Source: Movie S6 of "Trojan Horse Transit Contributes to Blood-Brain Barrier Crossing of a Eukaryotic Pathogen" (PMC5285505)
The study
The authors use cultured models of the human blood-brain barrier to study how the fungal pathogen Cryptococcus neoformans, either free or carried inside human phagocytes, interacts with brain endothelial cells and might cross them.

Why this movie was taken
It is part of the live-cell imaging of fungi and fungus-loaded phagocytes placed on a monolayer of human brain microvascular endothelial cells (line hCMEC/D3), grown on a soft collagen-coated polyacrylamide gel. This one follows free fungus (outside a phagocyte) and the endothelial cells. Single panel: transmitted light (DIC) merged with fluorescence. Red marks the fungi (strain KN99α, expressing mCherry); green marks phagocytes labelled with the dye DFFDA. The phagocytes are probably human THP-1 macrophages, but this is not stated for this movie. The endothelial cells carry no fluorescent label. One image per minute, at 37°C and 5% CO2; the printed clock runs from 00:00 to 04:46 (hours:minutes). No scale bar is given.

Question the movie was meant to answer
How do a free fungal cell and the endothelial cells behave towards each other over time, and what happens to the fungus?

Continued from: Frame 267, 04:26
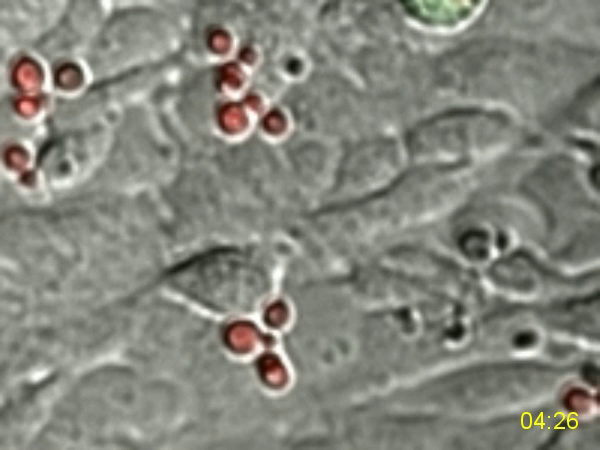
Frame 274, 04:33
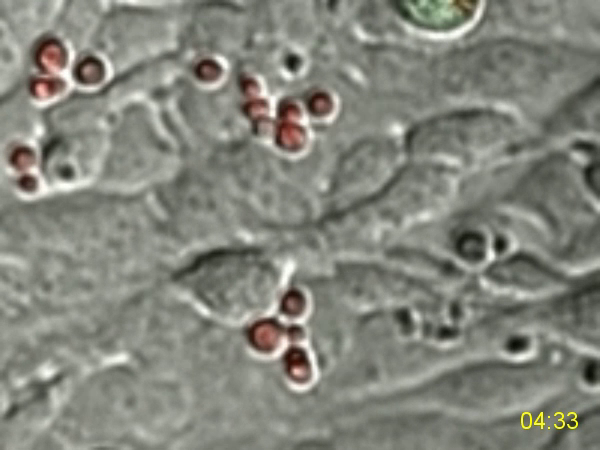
The large cluster breaks up and slides across the endothelium, so my 04:26 reading of stiff bonds between its yeasts was too general. One end yeast swings away from its neighbours until a clear gap opens at 04:32. The others then shift and fold into a tighter group by 04:33, probably pushed by another pulse of flow after a weak capsule link failed. A round, pale body with little mCherry now shows at the bend of the group. It could be a dim or out-of-focus yeast that the turn has exposed. The smaller cluster drifts about one diameter while keeping its members together.

The host rounds: its straight edge near the mother becomes a smooth arc from about 04:30, and its opposite tip shortens, as expected from cortical contraction. The fungal family moves over half a mother diameter away from that tip, fastest between 04:30 and 04:31, keeping its arrangement and contact with the margin. Host contraction or flow could drive this shift. The host's narrow bright edge still reaches toward the second bud. The yeasts stay crisp, mostly outside the host, with no sign of uptake.

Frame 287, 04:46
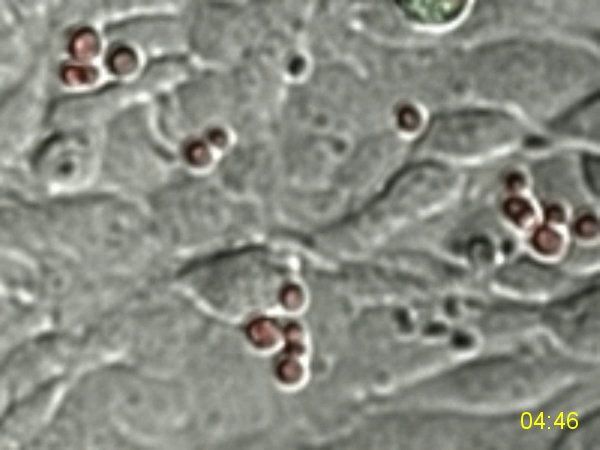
Fluid flow sweeps some loose fungi away while the host cell keeps its growing fungal family. The large cluster rolls most of the way across neighbouring endothelium, advancing mainly before 04:35 and again between 04:37 and 04:40. It turns but holds together, then slows beside a dark round body. Its pale member persists with faint mCherry, so it is a real yeast. The detached end yeast and a budding pair also tumble along, each with pauses. A group of large yeasts near the field's edge moves only about one diameter, although it does not touch the host, so the sheet can hold fungi elsewhere too.

On the host, mother and second bud barely move, but two small bodies now separate between mother and first daughter, distinct from 04:36. One is probably the mother's third bud and the other the daughter's first. The host stays compact, its bright edge shortening to a spot.

By the movie's end, the fungus has been retained and has multiplied, with no crossing visible; the family lies at the host's margin. Focal depth prevents ruling out shallow enclosure now, or uptake at 01:20–01:48.

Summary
Non-motile *Cryptococcus* reaches brain endothelial cells by fluid drift, so lasting contact depends on adhesion, while host actomyosin can move whatever is attached. A free yeast, followed by its mCherry from the field's edge, drifted about 1.7 diameters per minute until it met a thicker, apparently endothelial cell at 00:06. It was drawn back along that cell as it rounded (00:18–01:12), passed within its outline (01:20), protruded on the far side (01:36) and was drawn in again (01:48), possibly a passing uptake. The yeast began budding at about 01:50. mCherry confirmed the bud at 02:36, a second bud appeared at about 03:12, and the first daughter pivoted around her mother by 03:27 without leaving her. By 04:46 the family held mother, two daughters and two small bodies, probably newer buds. Meanwhile the host repeatedly contracted and relaxed without lasting spreading. Other yeasts arrived singly or in clusters and budded. Some rolled, paused and left, probably in pulses of flow; others stayed within a few diameters for tens of minutes. The DFFDA-labelled phagocyte stayed round and played no visible part. The sheet showed no obvious gap.

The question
The movie answers this partly. It clearly shows that one free yeast keeps contact with one host cell for over four hours, moves with it, and lives and multiplies (00:18–01:48, 02:36, 03:16–03:34, 04:46). Some other yeasts touch or pass endothelial cells without capture (03:00–03:03, 04:00–04:16). A single DIC plane leaves uptake open. From 01:20 the host's edge closed behind the yeast, which lost its pale rim, and at 01:36 it protruded without regaining it. Engulfment, extrusion and re-entry would fit, but so would carriage over the dome at another height. From about 03:00 the fungi lie mostly outside the host, and no crossing of the sheet is visible. mCherry is missing during the possible uptake. Whether the host reacts to the fungus is also unresolved, because another cell rounded without visible fungal contact (03:16).

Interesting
1. The held yeast behaves as if elastically tethered: it was displaced by a third of its diameter at 03:36 and was back by 03:37. Capsule bound to host membrane could explain this. I am moderately sure of attachment, but not of its molecules. Optical-tweezer pulling, with acapsular mutants or blocked hyaluronan–CD44 binding (implicated in other work, PMC11355766), would test it.

2. Daughters remain near the mother, so one adherent yeast could seed a local colony on the barrier. I am confident that they stay close, but unsure whether they adhere to the mother or to the host. Groups away from this host also stayed for long periods (for example 03:52–04:46), so lasting contact is not unique to it. Labelled capsule and membrane, imaged in three dimensions under controlled flow, would distinguish these and settle whether the yeast was ever inside. Other work reports that brain endothelium takes up this fungus by macropinocytosis (preprint, PMC12637815).

3. The host cycles between taut and slack shapes (domed at 03:22–03:40, folded at 03:44–03:52, tightened again at 04:19) without settling. This could reflect unstable adhesion to the soft gel, stress or fungal contact. I am sure of the cycling but not of its cause. Comparing yeast-free cells, stiffer gels and myosin inhibition, with a viability dye and junction marker, would help.

